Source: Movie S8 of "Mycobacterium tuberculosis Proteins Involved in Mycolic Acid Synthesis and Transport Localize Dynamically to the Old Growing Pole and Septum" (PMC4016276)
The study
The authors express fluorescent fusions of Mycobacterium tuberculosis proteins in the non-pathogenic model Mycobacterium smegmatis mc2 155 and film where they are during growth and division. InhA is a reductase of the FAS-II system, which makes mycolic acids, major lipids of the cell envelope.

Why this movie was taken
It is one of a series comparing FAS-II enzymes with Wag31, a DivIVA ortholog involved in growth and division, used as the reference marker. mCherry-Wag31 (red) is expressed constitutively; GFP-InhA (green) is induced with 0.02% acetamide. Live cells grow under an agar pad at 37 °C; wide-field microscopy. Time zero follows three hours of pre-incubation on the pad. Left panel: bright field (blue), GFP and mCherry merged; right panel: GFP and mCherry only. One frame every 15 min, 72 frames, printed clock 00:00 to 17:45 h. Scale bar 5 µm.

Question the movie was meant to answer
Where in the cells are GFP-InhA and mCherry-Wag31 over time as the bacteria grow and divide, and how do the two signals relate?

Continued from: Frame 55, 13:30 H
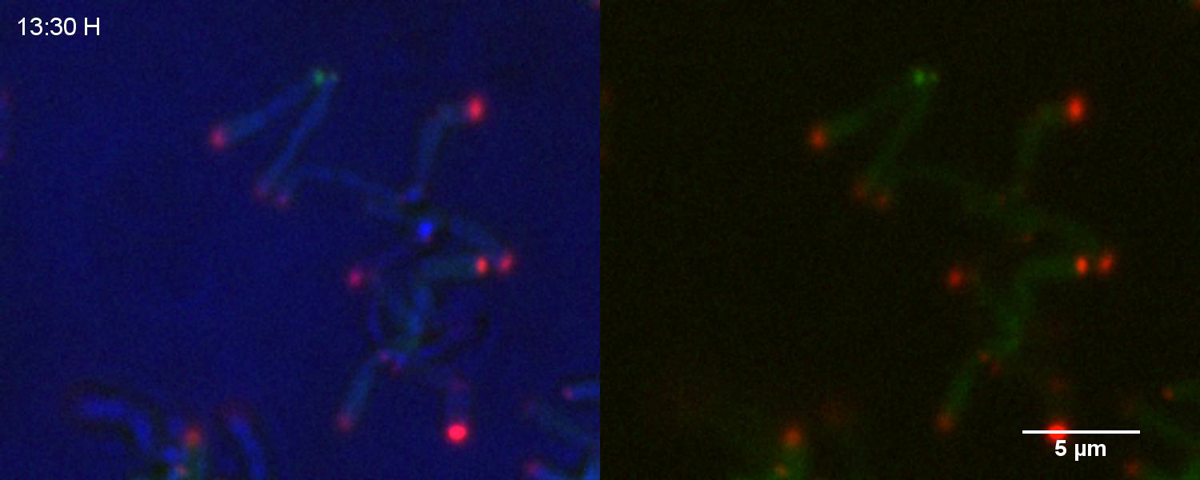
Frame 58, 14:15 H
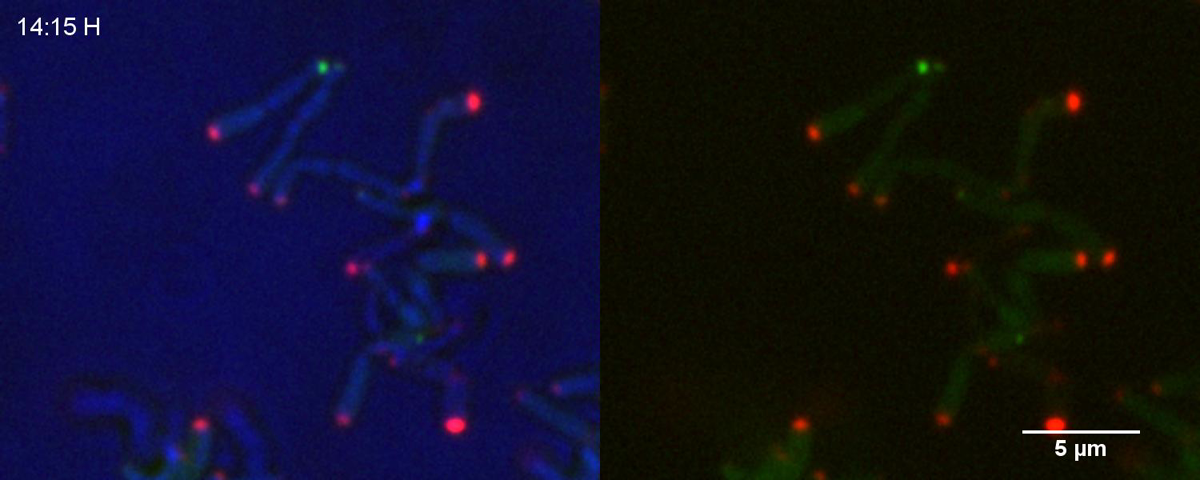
The outer daughter's two arms now behave as separate cells with unequal GFP-InhA at their young poles. The foci persist as a bright one and a faint one on adjacent tips, resolving again at 14:00 and 14:15, while the arms reach about 5.4 and 6.3 µm. The brighter focus is now about a quarter stronger than at 13:15, although the nearby cytoplasm is no brighter, so InhA is still collecting there rather than only coming back into focus. The local InhA was shared unequally between the daughters. A pole-associated pool or a growing, unevenly split aggregate could both do this.

In the inner pair, one sliding tip again carries a weak GFP-InhA spot, with Wag31, by 13:45 and still at 14:15, as another young pole would. The faint GFP focus among the InhA-rich pair is visible at 13:45 and clear at 14:15, although crowding hides which cell owns it. The lower daughter's young pole beside the sluggish rod keeps gaining Wag31.

Such foci therefore recur near recent divisions, while the brightest mCherry-Wag31 poles still lack GFP peaks. The sluggish cells remain unchanged, and the halted upper short pair begins to show more diffuse mCherry along its bodies.

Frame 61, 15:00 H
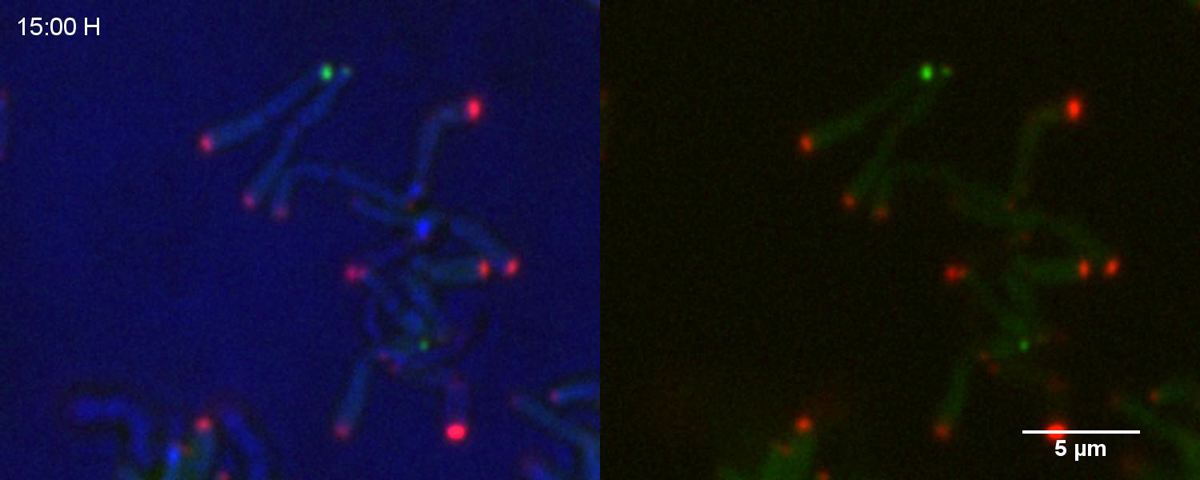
The outer daughter's two arms keep elongating as independent cells, from about 5.4 to 5.9 µm and 6.3 to 6.8 µm. Their outer mCherry-Wag31 poles advance, and the GFP-InhA foci on their young tips move slightly farther apart, from about 0.7 to 0.85 µm. Each focus therefore travels with its own tip, which strengthens the case for one per daughter, still unequal. The brighter one also gains a little more GFP-InhA.

The GFP-InhA focus near the young ends of the InhA-rich pair is strengthening too. It dips with defocus at 14:30, then at 15:00 exceeds its 14:15 contrast by about half although the surrounding cytoplasm looks dimmer. This suggests a local pool that keeps collecting enzyme, but a growing aggregate would look the same, and crowding still hides its owner.

The inner pair's weaker GFP spot does not last: by 14:45 that tip shows mainly faint Wag31, and by 15:00 no clear GFP focus. Visible InhA accumulation is thus not a constant feature of young poles. The brightest Wag31 poles still lack GFP peaks, and the sluggish cells remain unchanged. In the halted upper short pair, diffuse mCherry is now about twice its 13:15 level while GFP-InhA is not, as if Wag31 were accumulating off the pole without growth to dilute it.

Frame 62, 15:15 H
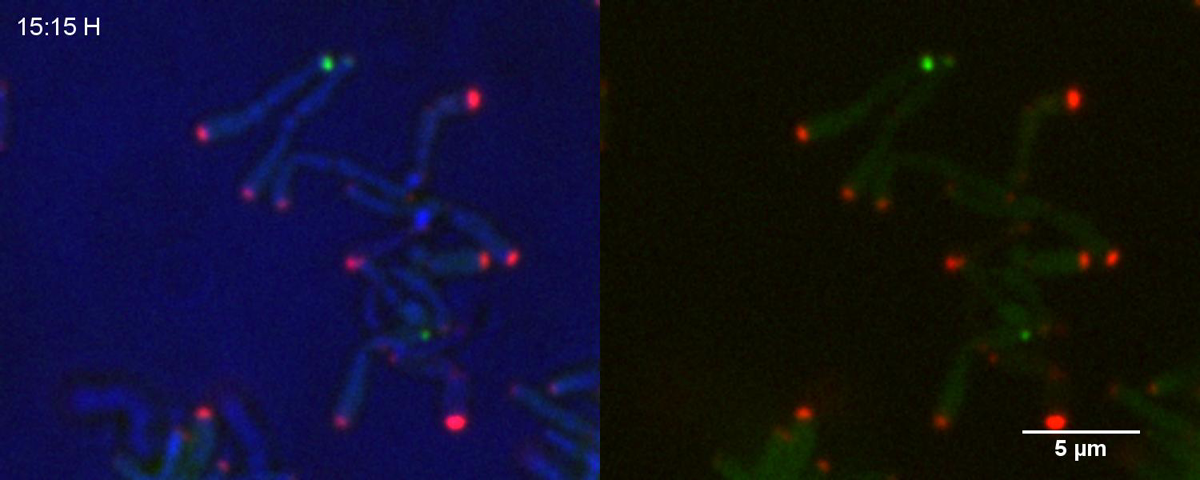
The system changes little in these 15 minutes, and no new division is visible. The outer daughter's two arms gain at most 0.1 to 0.2 µm each, near the measurement limit but in line with their earlier rate.

The strong GFP-InhA focus stays on the same young tip. Its partner on the sister tip is fainter and now mixed with weak mCherry-Wag31. This may mean that InhA there is dispersing or being diluted, but one dimmer frame could also be a focus effect, so loss is not established. The small focus among the young ends of the InhA-rich pair also stays in place, so this pool is not simply diffusing away, whether it is bound enzyme or an aggregate.

Weak Wag31 is slightly easier to see at young tips in the inner pair and at the upper short daughter's bend, without matching GFP peaks. The bright Wag31 poles remain free of GFP foci too, so the overlap is still only partial.

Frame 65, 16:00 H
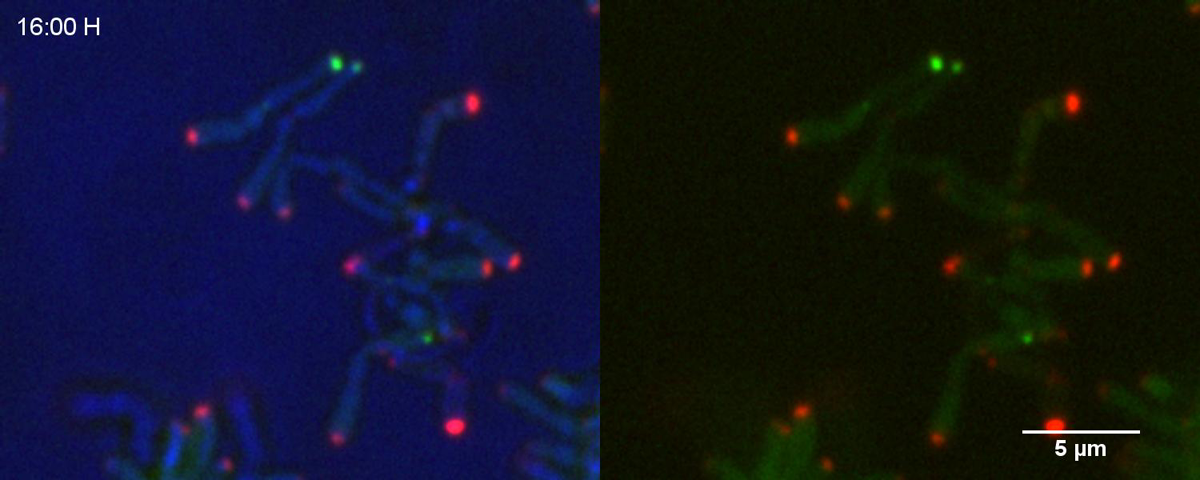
The two arms of the outer daughter keep growing as independent cells, each gaining roughly 0.6 to 0.8 µm to reach about 6.9 and 7.5 µm. Measured against the non-growing cells, their outer mCherry-Wag31 poles and their GFP-InhA-marked young tips both move outward. This fits growth at both ends, though a sliding cell body could contribute.

The fainter GFP-InhA focus on the sister tip is distinct again from 15:30 and clearest at 16:00. The dispersal I suggested at 15:15 is therefore not supported; each young pole still keeps its own, unequal pool.

The more GFP-bright arm has also begun to bend along its length, and by 16:00 a small GFP-InhA spot lies at that bend. This resembles the start of the previous division's focus, so it may be a future division site, but it is clear in only one frame and no matching Wag31 is visible. Another small spot appears in the crowded cluster with the same uncertainty. Bright Wag31 poles still lack GFP peaks.

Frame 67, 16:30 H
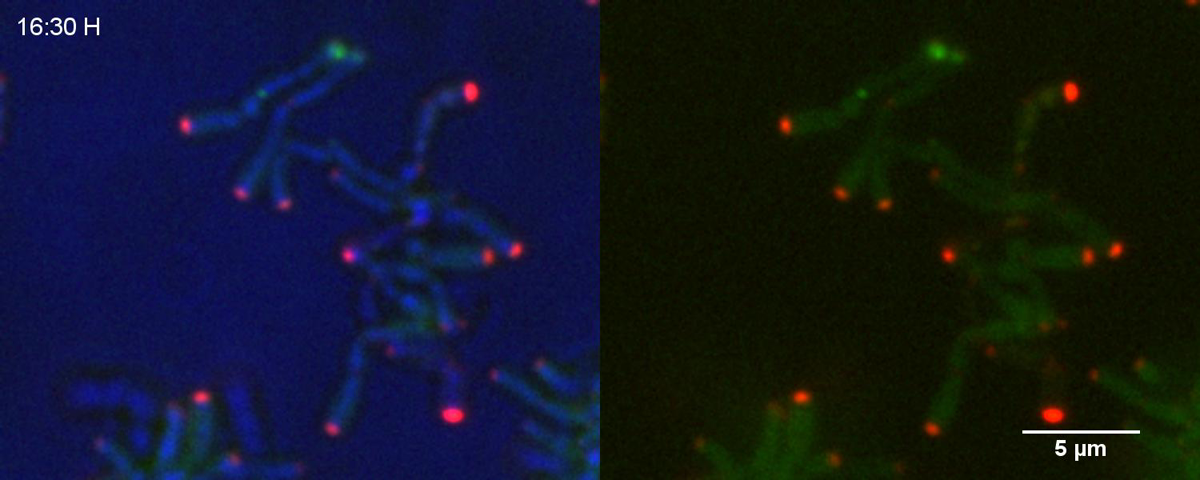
The more GFP-bright arm of the outer daughter is probably preparing its next division. Its small GFP-InhA spot is still there at 16:15 and more distinct at 16:30, so it was not flicker. It lies close to mid-cell, about 3.6 µm from each end, where the body now has a sharper step. The previous division began with a similar focus at a bend, so local FAS-II enrichment at an envelope-building site gains support, although a trapped aggregate at a kink remains possible, and no separation is visible.

The sister arm shows the reverse: weak mCherry-Wag31 at its mid-cell bend without a GFP peak. Wag31 and visible InhA accumulation therefore need not coincide at presumptive division sites.

The arms reach about 7.2 and 7.8 µm. The focus in the crowded cluster is present at 16:15 but lost at 16:30. The young-tip GFP foci blur then too, so a focal shift may explain this rather than InhA dispersal. Bright Wag31 poles still lack GFP peaks.

The halted upper short pair, unchanged in length since its snap, now has about four times the diffuse mCherry of 13:15 and small Wag31 spots along its bodies. Its Wag31 is no longer confined to poles and the bend, perhaps because constitutive synthesis continues without growth.

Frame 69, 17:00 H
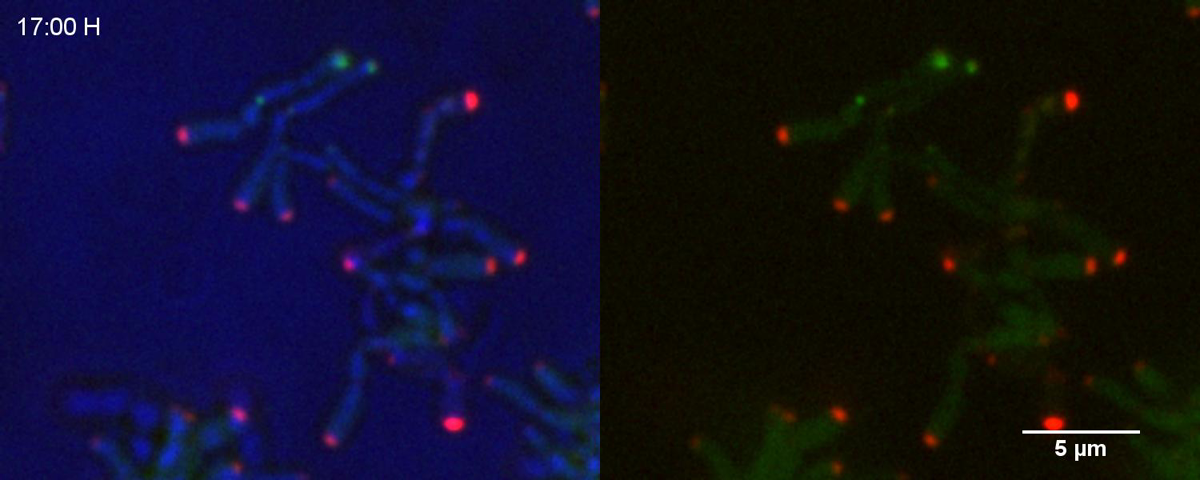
A cell in the neighbouring microcolony has probably divided by snapping. Its bright mCherry-Wag31 pole stays put through 16:45, then lies about 1.5 µm to the side at 17:00, with its GFP-filled body tilted. That is far too fast for tip growth, but its hinge is hidden, so a sudden push from neighbours remains possible.

The outer daughter's sister arm extends its young pole. Its GFP-InhA-marked tip moves further past the brighter one, widening the gap from about 0.8 to 1.3 µm, and the focus stays with it. At this arm's mid-cell bend a small GFP-InhA spot now lies with the weak Wag31, so both proteins can meet at a presumptive division site. The GFP-bright arm lengthens little. Its mid-cell GFP-InhA spot blurs at 16:45 but returns in place, supporting a stable pool, though without separation. A third, fainter GFP spot lies at a bend within one cell of the inner pair, so such pools recur at bends in three cells.

The crowded-cluster focus has not returned. The brightest young-tip focus is also still well below its 16:15 contrast, so the plane of focus has not come back and a focal cause remains likely, although dispersal is possible. Bright Wag31 poles still lack GFP peaks.

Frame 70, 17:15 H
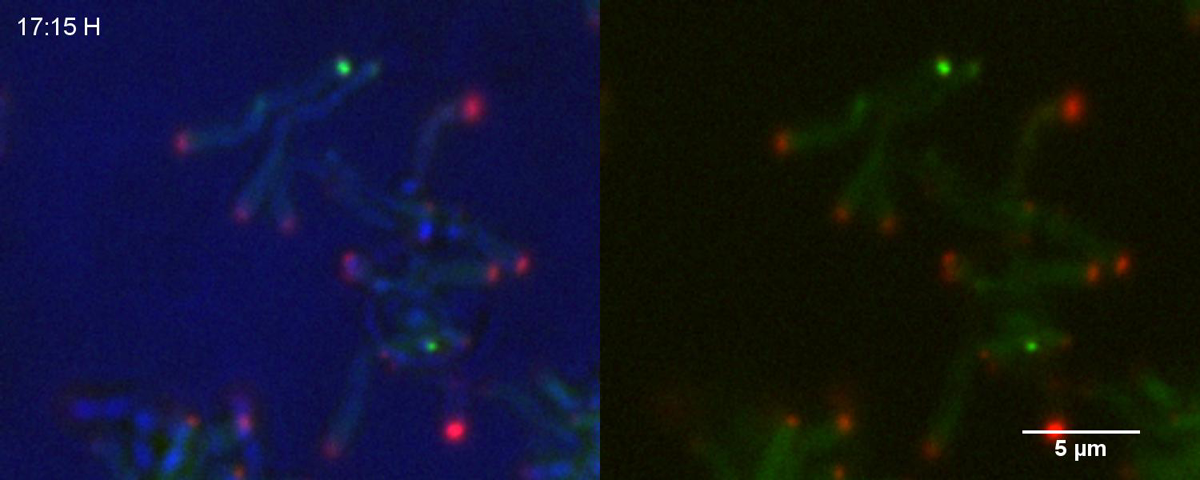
The compact GFP-InhA pool in the crowded cluster is visible again, bright and small within the GFP-filled bodies and stronger than before it vanished. It returns as the plane of focus shifts: many mCherry-Wag31 poles blur while this spot and the brighter young-tip focus sharpen. Its reappearance supports a focal cause for its absence since 16:30 and makes dispersal of the enzyme unlikely. A different focus is still possible because crowding hides the owner cell. It has no matching Wag31 spot, so a retained aggregate would look the same as bound FAS-II enzyme.

In the outer daughter's arms, no growth or separation is measurable. The sister-tip and mid-cell GFP-InhA signals soften in place, as expected from defocus. The neighbouring microcolony's displaced Wag31 pole holds its new position, consistent with a completed snap.

At the cluster's edge, two Wag31 poles are resolved again. One should be the sluggish rod's bright pole and the other the InhA-rich lower daughter's young pole, which has lain against it since about 12:30; they now appear stacked rather than side by side, so one has probably shifted. The two are closer in brightness than when they met, partly through defocus. Bright Wag31 poles still lack GFP peaks.

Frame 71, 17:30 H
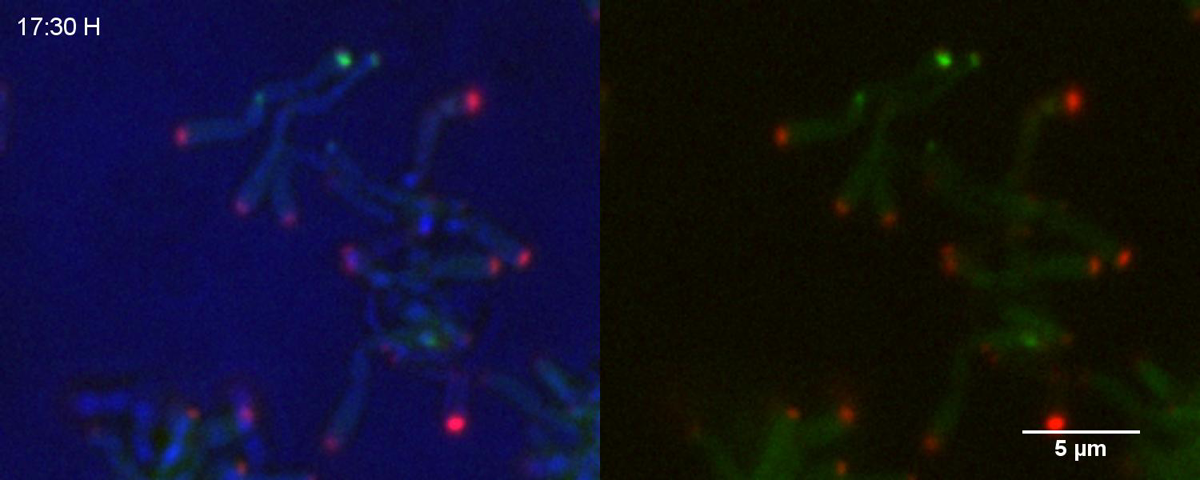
No new division or measurable elongation is visible in these 15 minutes; what changes is which local GFP-InhA pools are in focus. The sister-tip and mid-cell GFP-InhA foci of the outer daughter's arms sharpen again in their old places, so their softening at 17:15 was not enzyme dispersal. The crowded-cluster focus fades into the GFP-filled bodies at the same time. This opposite behaviour suggests that the pools sit at different depths, as expected where crowded cells begin to tilt and pile up, and explains how the cluster focus could be missing at 17:00 while the mid-cell spot was sharp.

The small GFP-InhA spot in the inner pair also sharpens again. It lies at a stepped bend within one cell, not at the young pole that carried GFP earlier: that pole belongs to the sister and now shows weak Wag31 about 1.3 µm away. This is therefore probably another presumptive division site, like the bends in the outer daughter's arms, rather than the earlier polar pool returning.

The Wag31 pole at the cluster's edge remains double, with its two parts changing in relative brightness, which fits two poles lying together. Bright Wag31 poles still lack GFP peaks.

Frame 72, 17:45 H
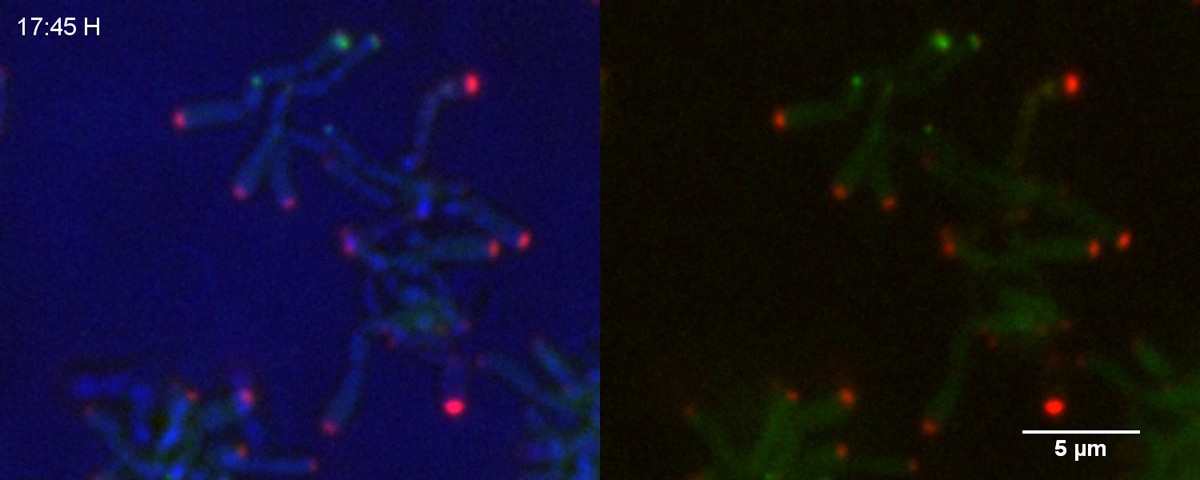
The bacteria show no new division or measurable elongation in this last interval, once the shift of the whole field is allowed for. The GFP-InhA pools again respond to focus. The spots at the GFP-bright arm's mid-cell bend and at the inner pair's bend become smaller and crisper, while the crowded-cluster focus, still distinct at 17:30, now blends into haze. The inner-pair spot has been present since about 16:30, softened at 17:15, and has no Wag31 of its own. At the sister arm's mid-cell bend weak GFP-InhA and faint Wag31 lie together, and on its young tip faint Wag31 accompanies the GFP-InhA, so both kinds of site can hold both proteins.

Over the movie, Wag31 stays strongest at established poles and is weak at young ends, where it builds up as they grow. Most InhA fills the cytoplasm, with lasting local pools at several bends and young poles. This fits FAS-II supplying mycolic acids at young envelope, although induced-fusion aggregates would look alike. The sluggish cells, Wag31-rich but GFP-poor, and the upper short pair, halted since its snap while diffuse mCherry rose along it, show that Wag31 alone does not ensure growth.

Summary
These mycobacteria elongate at poles marked by mCherry-Wag31 and often divide by abrupt snapping. Divisions appear by 00:15, 01:15 and 10:15, and probably at 11:00. A faint Wag31 spot marked the 01:15 site beforehand. Where pole brightness could be followed, the bright pole usually passed to the shorter daughter. New poles began with little Wag31, gained it over hours and became growth sites. The upper cell's new-pole focus brightened and advanced by 08:00, so that cell grew at both ends before dividing around 09:30 to 10:00. The lower InhA-rich daughter's new pole did the same after 11:30.

GFP-InhA was barely detectable at first. It rose unevenly between cells, probably through induction, and mostly filled the cytoplasm. From 11:30 a local InhA focus formed at a bend, gained intensity for about three hours, and by 13:30 there were two, one on each young tip. These foci then travelled with their tips. Similar spots appeared at new bends in three cells between 16:00 and 17:00. FAS-II enzyme may therefore gather where young envelope is built, supplying mycolic acid precursors, but clumped fusion protein remains possible.

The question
The movie answers this partly. It clearly shows that mCherry-Wag31 forms lasting foci, strongest at established poles and weak at division sites and young poles (00:00, 08:00, 17:45). GFP-InhA is mainly diffuse in the cytoplasm (08:00), with later foci at some bends, septal sites and young poles (12:15, 13:30, 16:00, 17:45). The two overlap only sometimes: one young pole carries both at 12:15, a mid-cell bend at 17:00 and the sister tip at 17:45, whereas the brightest Wag31 poles show no InhA peak. Simple constant colocalisation is therefore not supported. In companion movies, GFP alone fills the cells without comparable foci, and GFP-InhA forms bright foci without mCherry-Wag31, so the foci come from the InhA fusion and do not need the Wag31 reporter. Wide-field blur, crowding, weak early GFP and possible aggregation leave open whether InhA is recruited, and no physical interaction can be inferred.

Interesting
First, growth and Wag31 abundance come apart. The lowest cell keeps a huge Wag31 focus yet stays near 2 µm throughout, its sister and the rod above do not grow either, and both pieces of the upper short daughter stop at about 2 and 3 µm after 10:15. In that halted pair diffuse mCherry rises about fourfold between 13:15 and 16:30, while GFP-InhA changes little. Wag31 may need active precursor synthesis, or these cells may be damaged; continued reporter synthesis without dilution could explain the diffuse rise. I am sure of the poor growth, not its cause. Fluorescent D-amino acid or trehalose pulses with a viability dye would test this.

Second, InhA foci appear at bends before or during separation, grow, and are shared unequally. They could be septal enzyme pools or inherited aggregates. I am confident they persist, and that brief disappearances were mostly focus, but unsure of their nature. FRAP, a membrane dye, native-level tagging and an aggregate marker would help distinguish these.

Third, the daughter inheriting the bright pole was usually the shorter one. In other work, the sister inheriting the old pole is typically larger and faster growing [PMC5871693], so either brightness is a poor guide to pole age here or these slow-growing, fusion-expressing cells are unusual. My confidence is low to moderate, because few divisions were seen and some hinges were hidden. Tracking many lineages from pulse-labelled walls, including Wag31-depleted cells, would test it.

